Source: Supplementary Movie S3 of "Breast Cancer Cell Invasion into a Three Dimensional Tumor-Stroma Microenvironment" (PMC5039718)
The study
The authors build a microfluidic chip in which SUM-159 human breast cancer cells in a Matrigel:collagen I gel (tumor region) sit beside a collagen I gel (stroma region) flanked by media channels, and test what epidermal growth factor (EGF) does to the cells.

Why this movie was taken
To follow single cells in x, y and z within the stroma matrix. One in ten SUM-159 cells carries mCherry; the rest are unlabelled. Here labelled cells appear as dark bodies on grey, in a tilted view of the imaged volume (outer wire box). Nikon NIS Elements thresholded the stacks, built 3D cell bodies and tracked them; the small white boxes, coloured patches and coloured lines are probably its detections and tracks, but are not explained. Time-lapse used a 10x objective, z-step 3.45 µm, one stack per 45 min; no clock is shown. Whether EGF was present, and which day was filmed, is not stated for this movie. The scale bar is labelled 100 px; the legend says 100 µm.

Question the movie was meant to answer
How do individual cells behave over time in the 3D matrix, in speed, path straightness and direction, if they move at all?

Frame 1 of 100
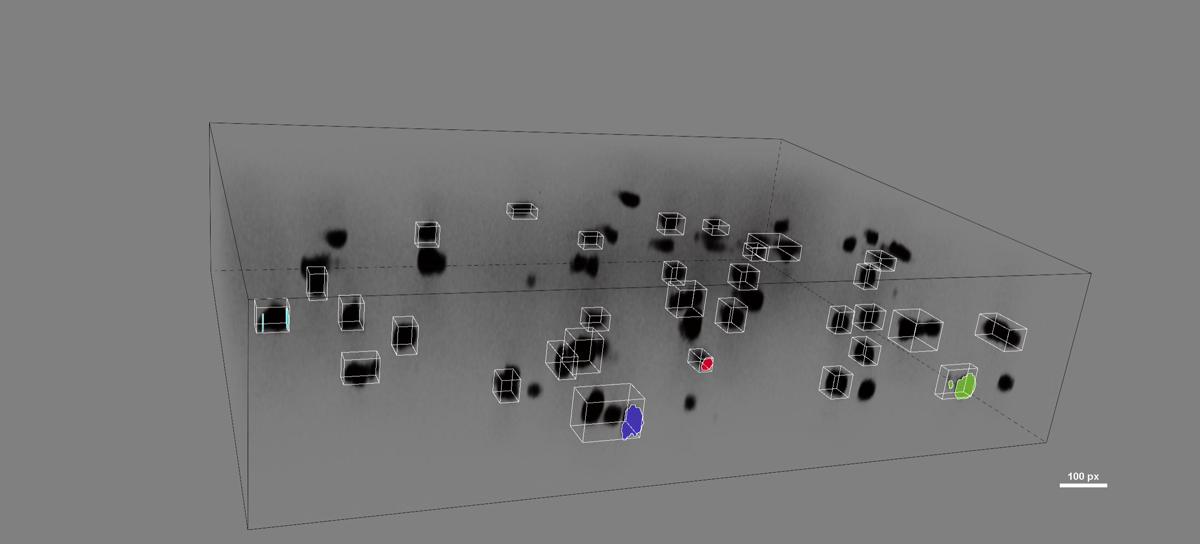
SUM-159 cells, a mesenchymal-like, triple-negative breast cancer line, sit dispersed through a three-dimensional collagen I matrix, the model stroma they enter from the neighbouring Matrigel:collagen tumor region. In such gels, mesenchymal cancer cells typically crawl by extending actin-driven protrusions, gripping fibrils through integrins and pulling the body forward with actomyosin, while matrix metalloproteinases such as MT1-MMP open pores too tight for the nucleus. EGF, through EGFR, can stimulate protrusion and motility, but whether it is present here is not stated. The movie asks whether individual cells move, how fast, how straight and in which direction.

At the start, several dozen mCherry cells are scattered through the volume at different depths, mostly as separate compact or oval bodies, with a few touching in pairs or small groups. That spacing fits dispersed single cells rather than a cohesive invading sheet, although about nine in ten cells are unlabelled, so apparently isolated cells may have unseen neighbours. No long protrusions are resolved, but the thresholded 10x volume would miss thin ones, and axial blur can stretch bodies in depth. Some outlines enclose more than one body, so they may not always represent single cells. One frame cannot show which cells are migrating.

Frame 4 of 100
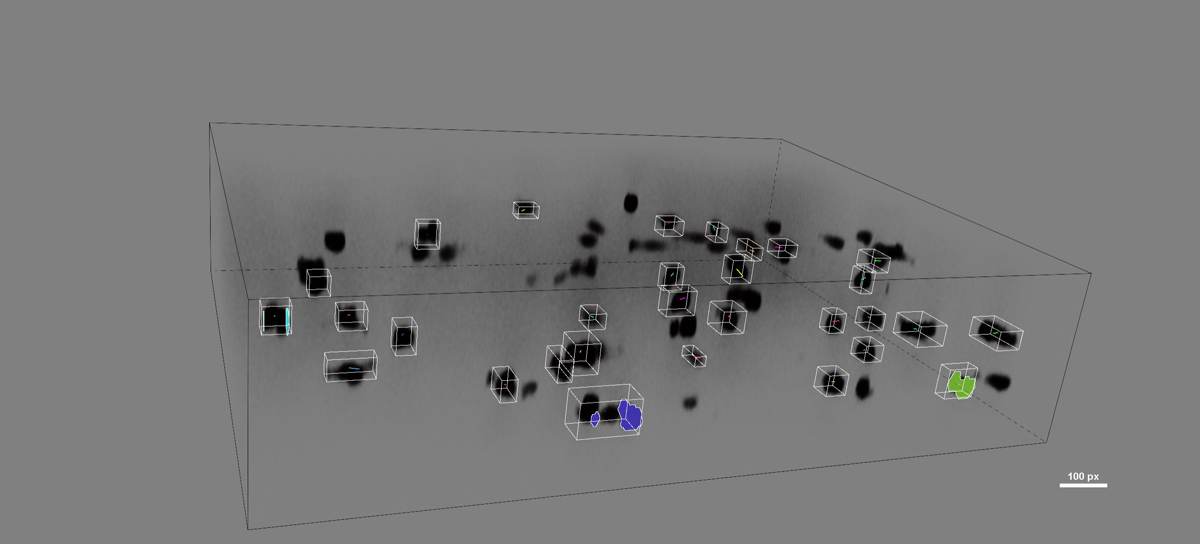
The SUM-159 cells are alive and remodelling their shapes, while most shift by only about a fifth of a body diameter. Each stack is held for about five frames, so this is a single 45-min step. The short lines now inside many outlines support reading them as tracks. They point in different directions, but about four in five bodies also shift slightly the same way, so part of this step is probably gel or stage drift. No heading can be read from it yet.

Shape changes more than position. A tilted oval cell near the back becomes upright, and another body nearby is replaced by a longer, streak-like profile, perhaps one stretched cell or two aligned ones. Such changes fit cells probing the collagen with actin protrusions and contracting before their bodies advance, although no protrusions are resolved.

Two dark masses, one toward the back left and one near the centre, now each appear as two bodies. Touching cells pulling apart is the simplest explanation, but division or altered overlap in this projection is possible. The front cluster of three stays together.

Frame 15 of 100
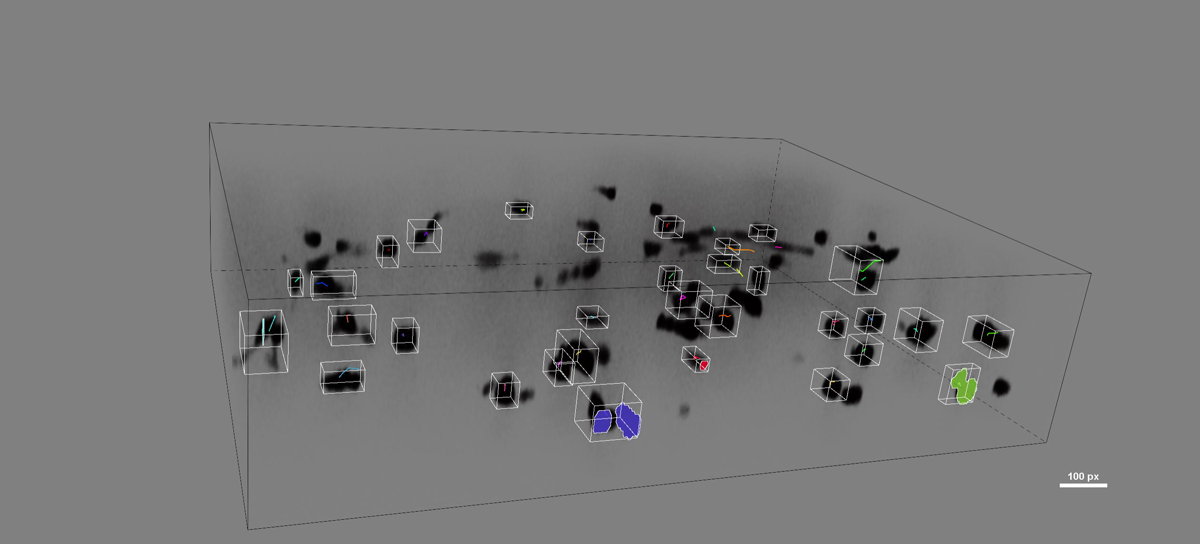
The SUM-159 population is beginning to separate into cells that travel and cells that mostly stay put. Over about 1½ h (two stacks), several cells toward the back right lay down longer, fairly straight tracks, while neighbours nearer the front right barely leave their starting positions. With so few time points, straightness is only provisional. The central cells' tracks are short, and one folds back on itself, so they move with little net progress. Headings still differ, giving no sign of a shared directional cue.

One unboxed cell in the back left group first stretches, with a faint extension on one side, then its body shifts about a body length that way. This order suits mesenchymal crawling: protrude, grip collagen, then pull the body forward. Adhesion and contraction are inferred.

Contacts change too: two front-right cells come together and stay touching, and the front trio tightens. The left-edge cell's long track may partly reflect altered segmentation as its outline elongates. Fixed neighbours beside movers suggest differences in cell state or local pore size, rather than gel drift.

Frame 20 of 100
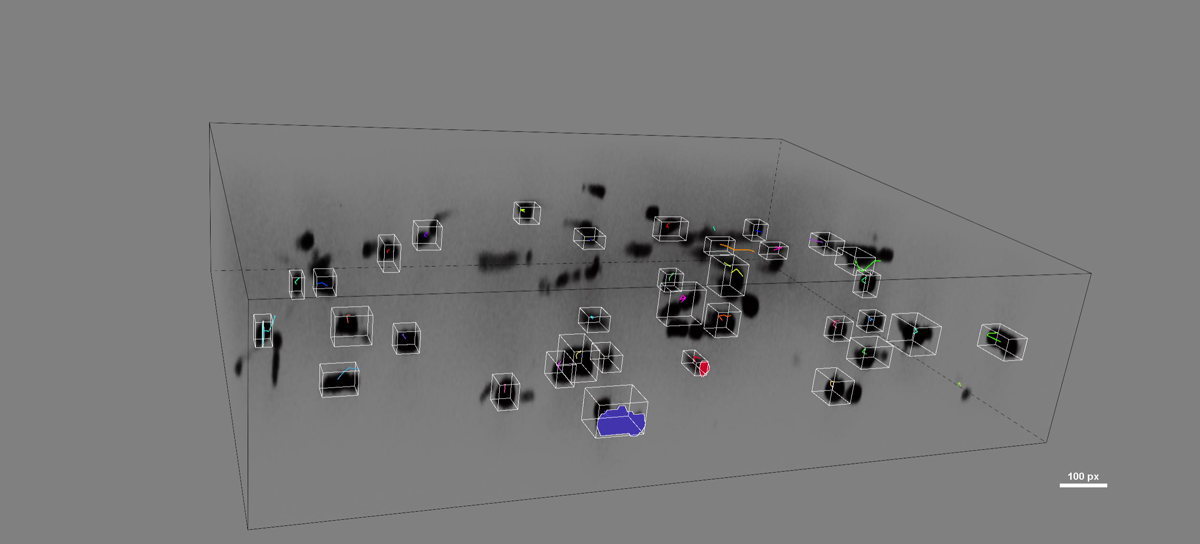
Several SUM-159 cells change direction in this single 45-min step. On the right, tracks fold into hooks or V shapes, and the rightmost cell reverses course. Two of the back-right tracks I called fairly straight now kink sharply, so persistence there is weaker than it looked, although one kink coincides with a merged detection splitting into separate cells.

One right-hand cell changes from rounded to angular, with several pointed corners, yet hardly moves. It is probably extending competing actin protrusions, with no single front winning. Farther back, a long streak shortens to a compact body, which would fit a rear retracting if it was one stretched cell.

At the front right, two labelled bodies are replaced by one small, faint one. Because this happens within one step, departure from the imaged volume is at least as likely as death with fragmentation or label loss. The left-edge mass resolves into separate bodies, supporting segmentation as part of its long track.

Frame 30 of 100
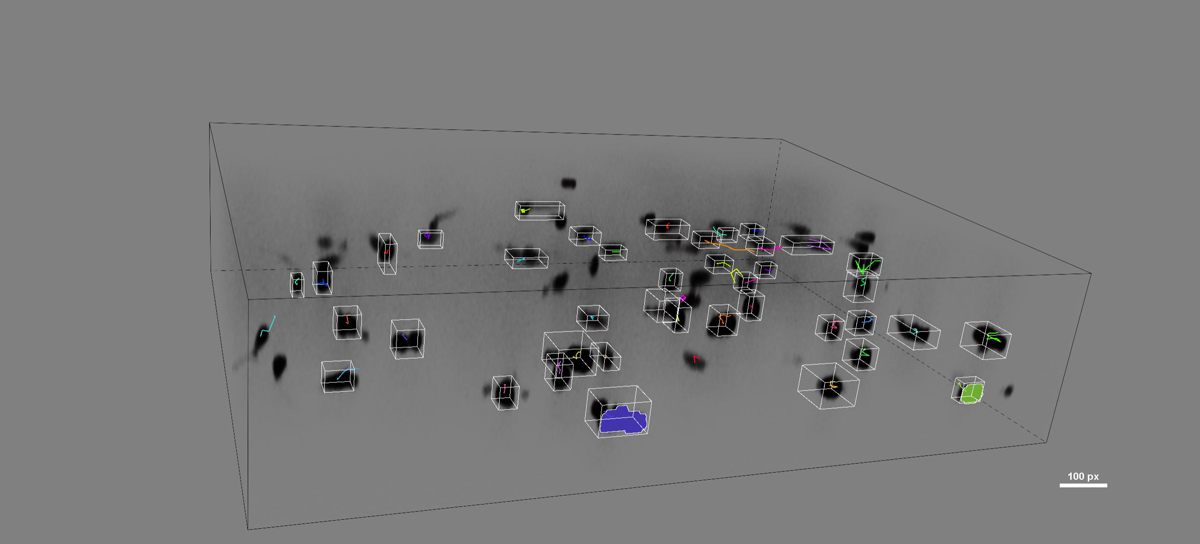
The SUM-159 cells keep reshaping and rearranging locally, with little net travel over about 1½ h (two stacks). The many-pointed cell on the right has become a spindle about twice as long as wide, as expected if its competing protrusions gave way to a single polarity, yet its body has barely moved. At the left edge, a thin streak shortens and thickens into an oval, possibly by actomyosin contraction. A back-right track doubles back on itself, so turning still limits persistence, while two neighbouring tracks lengthen more directly.

The central cluster loosens: its lower bodies disappear from their places and others become upright or separate, though overlap in depth blurs who went where.

At the front right, a larger body reappears with a small one beside it, making death less likely as the explanation for the earlier disappearance, unless new cells arrived. The nearby touching pair now shows as one round body, through close contact, overlap or loss of one cell. A small front-centre cell dims, perhaps leaving the imaged depth or losing label.

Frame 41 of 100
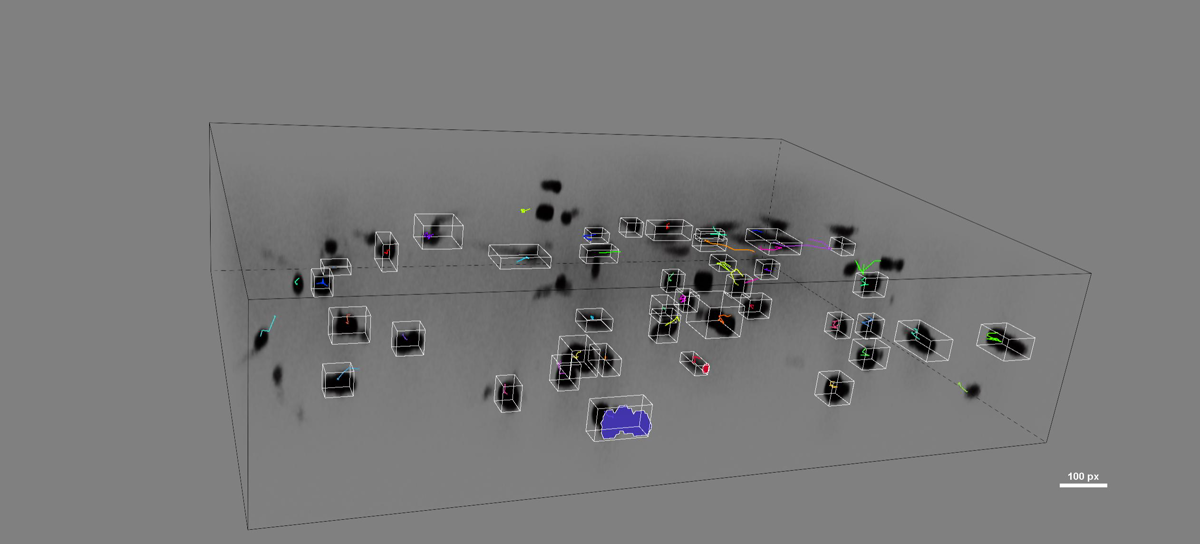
The SUM-159 cells still change shape far more than they travel over about 1½ h (two stacks). On the right, the spindle broadens into a tilted oval, so its polarity does not last, while the rightmost cell stretches to more than twice as long as wide and shifts by less than a body length. Limited traction or tight collagen pores could hold them, but the interval is too short to tell a held cell from a pausing one.

Farther back, a streak extends sideways from the crowded right-hand group, then becomes a compact, two-lobed body. A cell may have stretched and pulled itself out, or two aligned cells may have separated; division is possible, but no clear mother cell is seen. Near the back centre, an elongated cell becomes a dense, round body, and behind the central cells a tilted one becomes compact, through retraction of protrusions, rounding before mitosis or reorientation in depth.

The lower left-edge cell shrinks, and the small front-right companion disappears; loss and movement out of view remain indistinguishable. Most front cells hold their positions, so there is still no population-wide heading.

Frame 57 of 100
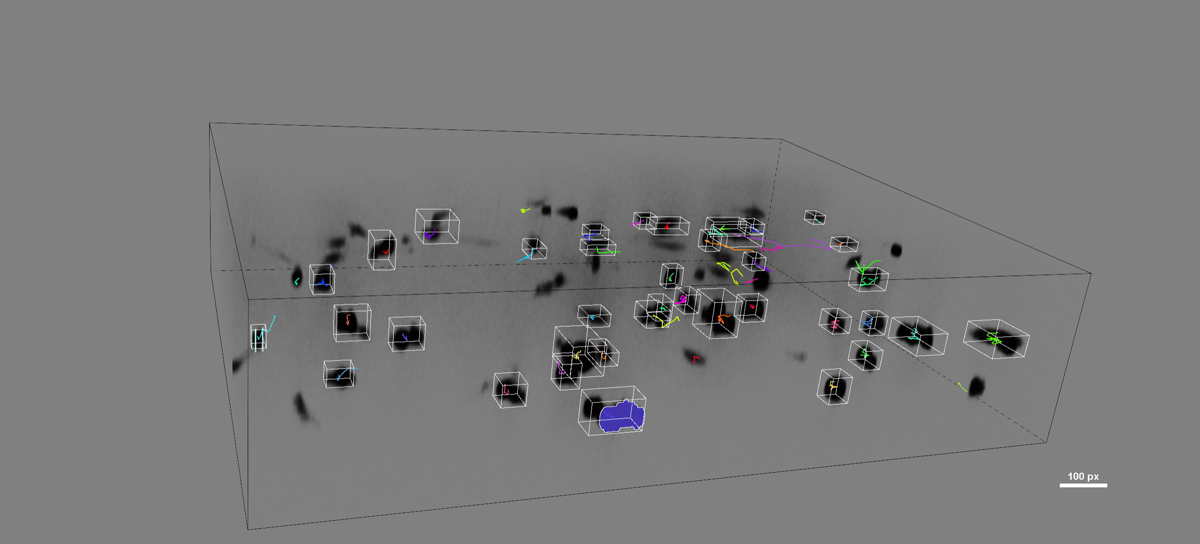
At least one SUM-159 cell may have divided during these 2¼ h (three stacks). Behind the central cells, the dense, compact body becomes a touching pair within 45 min and two separate bodies by the next stack; both then shrink and fade, and one is hard to tell from a nearby smudge. The order and pace fit mitotic rounding and cytokinesis, but daughters respreading are not seen, and two overlapping cells parting then leaving focus could look similar. The rounded back-centre body also shows two lobes in the next stack, but what follows is ambiguous.

Migration remains confined. The right-hand oval widens into a notched, two-lobed body, while the rightmost cell shortens, then stretches again, and their tracks knot in place. Nearly all bodies also rise together by about a fifth of a body diameter, so some track lengthening is drift. At the lower left, a faint body becomes a denser spindle, perhaps by stretching along fibrils or entering better focus.

The small front-centre cell loses its detection but stays visible, dim and nearly stationary, so an ended track need not mean death or departure.

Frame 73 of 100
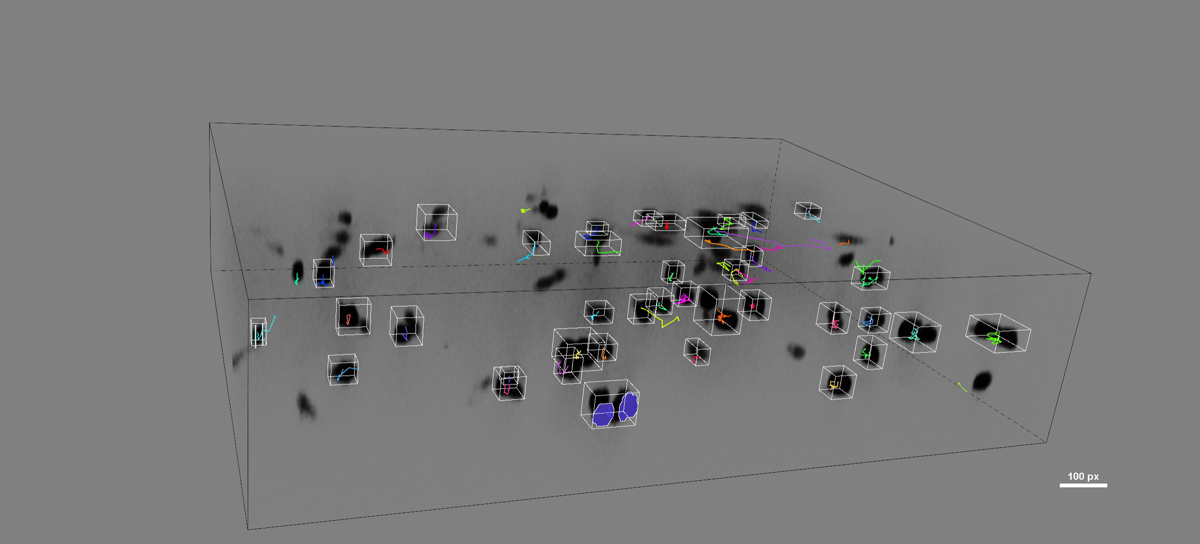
The SUM-159 cells are mostly exchanging contacts and reshaping in place over about 2¼ h (three stacks). In the front trio, the patch spanning two bodies narrows at its middle, then splits into two, while the group stays together. Since three cells were already there, neighbours loosening contact explains this better than a new division. Two back-centre bodies instead come together early and remain touching, so contacts form as well as break, though overlap in depth could mimic either.

The small front-centre cell becomes denser and regains its detection, confirming that its lost track was not death. A faint front-right smudge also condenses into a distinct body, through rounding or entry into better focus. Behind the right-hand group, a round cell shrinks to a speck, by death, label loss or departure.

The two-lobed right-hand body now shows two rounded lobes side by side, as a cell pinched by a collagen pore, a division or a close neighbour could each produce. The rightmost cell stretches further, then shortens, without advancing. Nearly all bodies again rise together by about a quarter of a body diameter, so short upward track segments are drift, not a shared heading.

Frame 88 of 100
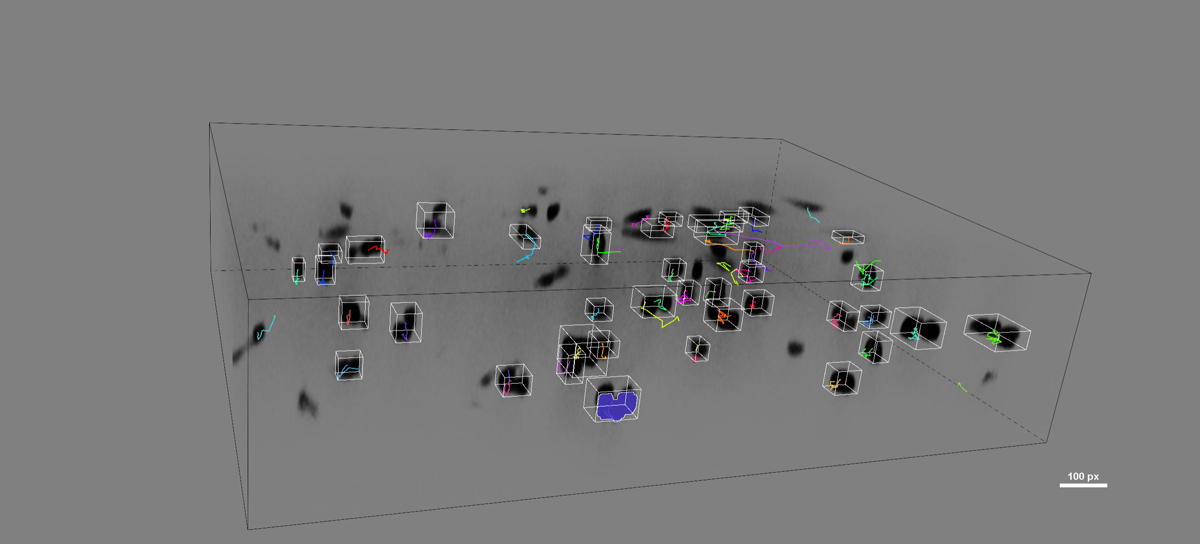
The SUM-159 cells keep loosening and renewing contacts without travelling far, over about 2¼ h (three stacks). In the front trio, the split patch rejoins midway and stays joined. With no clear approach of the bodies, this could be renewed contact or simply the threshold bridging close neighbours, so the earlier split is weaker evidence of detachment. A touching pair at the back centre parts early and stays apart, and the upper of two grouped cells right of centre gains its own detection while its partner's track only knots further.

Near the back centre, a cell with a faint downward tail becomes a dense, upright spindle. Its body has probably flowed into a leading protrusion, though stretching or a second cell entering focus could look similar.

At the front right, an undetected body shrinks stepwise to a faint remnant, by death, label loss or departure. The right-hand body keeps its two rounded lobes, without the lobes parting, and its elongated neighbour stays in place too. Apart from another slight shared rise in the first step, no common heading emerges.

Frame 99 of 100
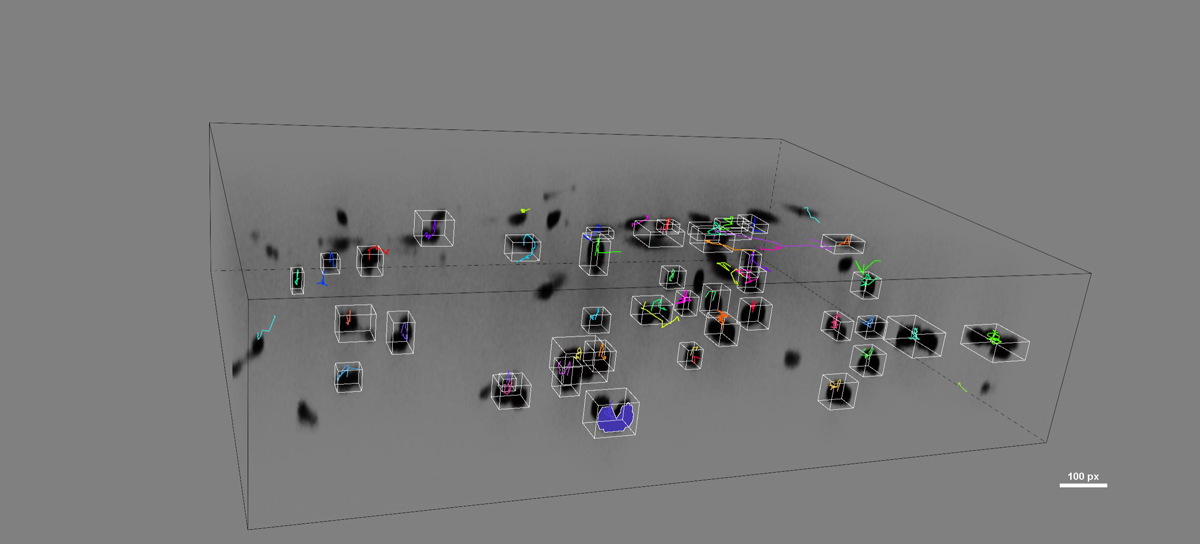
Over this last interval, about 1½ h (two stacks), the SUM-159 cells stay confined, reshaping while making little progress of their own. In the final stack nearly all bodies, detected or not, drop together by almost half a body diameter, undoing most of their earlier shared rise; this is gel, stage or focus drift, not migration, and it exceeds what most cells move by themselves in a step.

In the front trio, the notch between the two patched bodies deepens steadily while a bridge remains, consistent with loosening contact. Just behind them, the lower cell of the cluster gains its own detection as the bodies become more distinct. The rightmost cell narrows at its middle, so both right-hand bodies now look two-lobed. At the back left, an elongated cell becomes compact, probably by retracting or reorienting in depth. Its neighbour to the left disappears, and that cell's track seems to jump to the body above, so the segment is not reliable migration.

The front-right remnant darkens into a compact dot, weakening death as its explanation, although the drift may have changed its focus. Over the movie, shape activity and turning outweigh persistent invasion.

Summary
SUM-159 cells are mesenchymal-like breast cancer cells. In collagen I, such cells usually crawl by extending actin protrusions, gripping fibrils through integrins and pulling the body forward, often cutting tight pores with metalloproteinases. None of this machinery is visible here; only cell bodies and probable tracks are. The 100 frames hold only 20 different stacks, each repeated, so at 45 min per stack the movie spans about 14¼ h.

In the first 2¼ h (frames 1–15), dispersed cells changed shape and separated into a few movers, mainly at the back right, and many that stayed put. From about 2¼ to 6 h (frames 15–41), several tracks folded back, and a many-pointed cell became a spindle, then broadened again, without advancing. Between about 6 and 8¼ h (frames 41–57), one compact cell may have divided. From then to 14¼ h (frame 99), cells touched, parted and reshaped while most front cells stayed near their starting positions. All bodies drifted slowly upward from about frame 48 to 85, then dropped together in the last stack. Shape activity and turning outweighed sustained invasion.

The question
Partly answered. The cells do move, but unequally. Among 20 bodies that could be followed through every stack, with shared drift removed, net displacement in this view ran from under a tenth to 1.7 body diameters, with a median of about 0.4. Their net-to-path ratio was about 0.2, so persistence is low, though outline jitter lowers it and fast cells are more easily lost. Headings differ with no evident shared direction. The longest straight segments, at the back right, may include tracking jumps. Elsewhere, single SUM159 cells in 1 mg/ml collagen I were reported to move faster and more persistently than MDA-MB-231 cells (PMC10929179), so this confinement may belong to this gel or field. Absolute speed cannot be given reliably: the scale label conflicts with the legend, the view is tilted, z movement is barely readable, and the 45 min interval is not confirmed by a clock. With EGF status unstated and no control, this movie cannot test EGF's effect.

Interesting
First, the two right-hand cells change shape repeatedly, one from pointed to spindle to two-lobed, the other stretching, shortening and finally narrowing at its middle, yet over 14 h each ends within about a third of a body diameter of its start. Protrusion may be uncoupled from traction, or pores may pinch and hold the nucleus; two-lobed bodies could also be dividing or touching cells. I am confident of the pattern, not the cause. Imaging collagen and nuclei, then varying pore size or inhibiting metalloproteinases, would test it.

Second, bodies that travel a body diameter or more lie mostly toward the back and left, while most front cells stay. Local matrix, unlabelled neighbours or cell state could explain this, but tracking errors in the crowded back could exaggerate it, so confidence is low. Labelling all nuclei, imaging collagen and retracking by hand would help.

Third, a compact cell behind the central group becomes two between frames 41 and 57, within about 1½ h. In the companion projection movie, a stromal cell goes from tapered to round to two-lobed to two bodies over a few consecutive images, so division in the stroma is plausible. In collagen, some MDA-MB-231 cells even stay elongated through mitosis (PMC4872764), so divisions may be missed. Parting of overlapping cells remains possible here. A histone or FUCCI reporter with finer z and time sampling would decide.

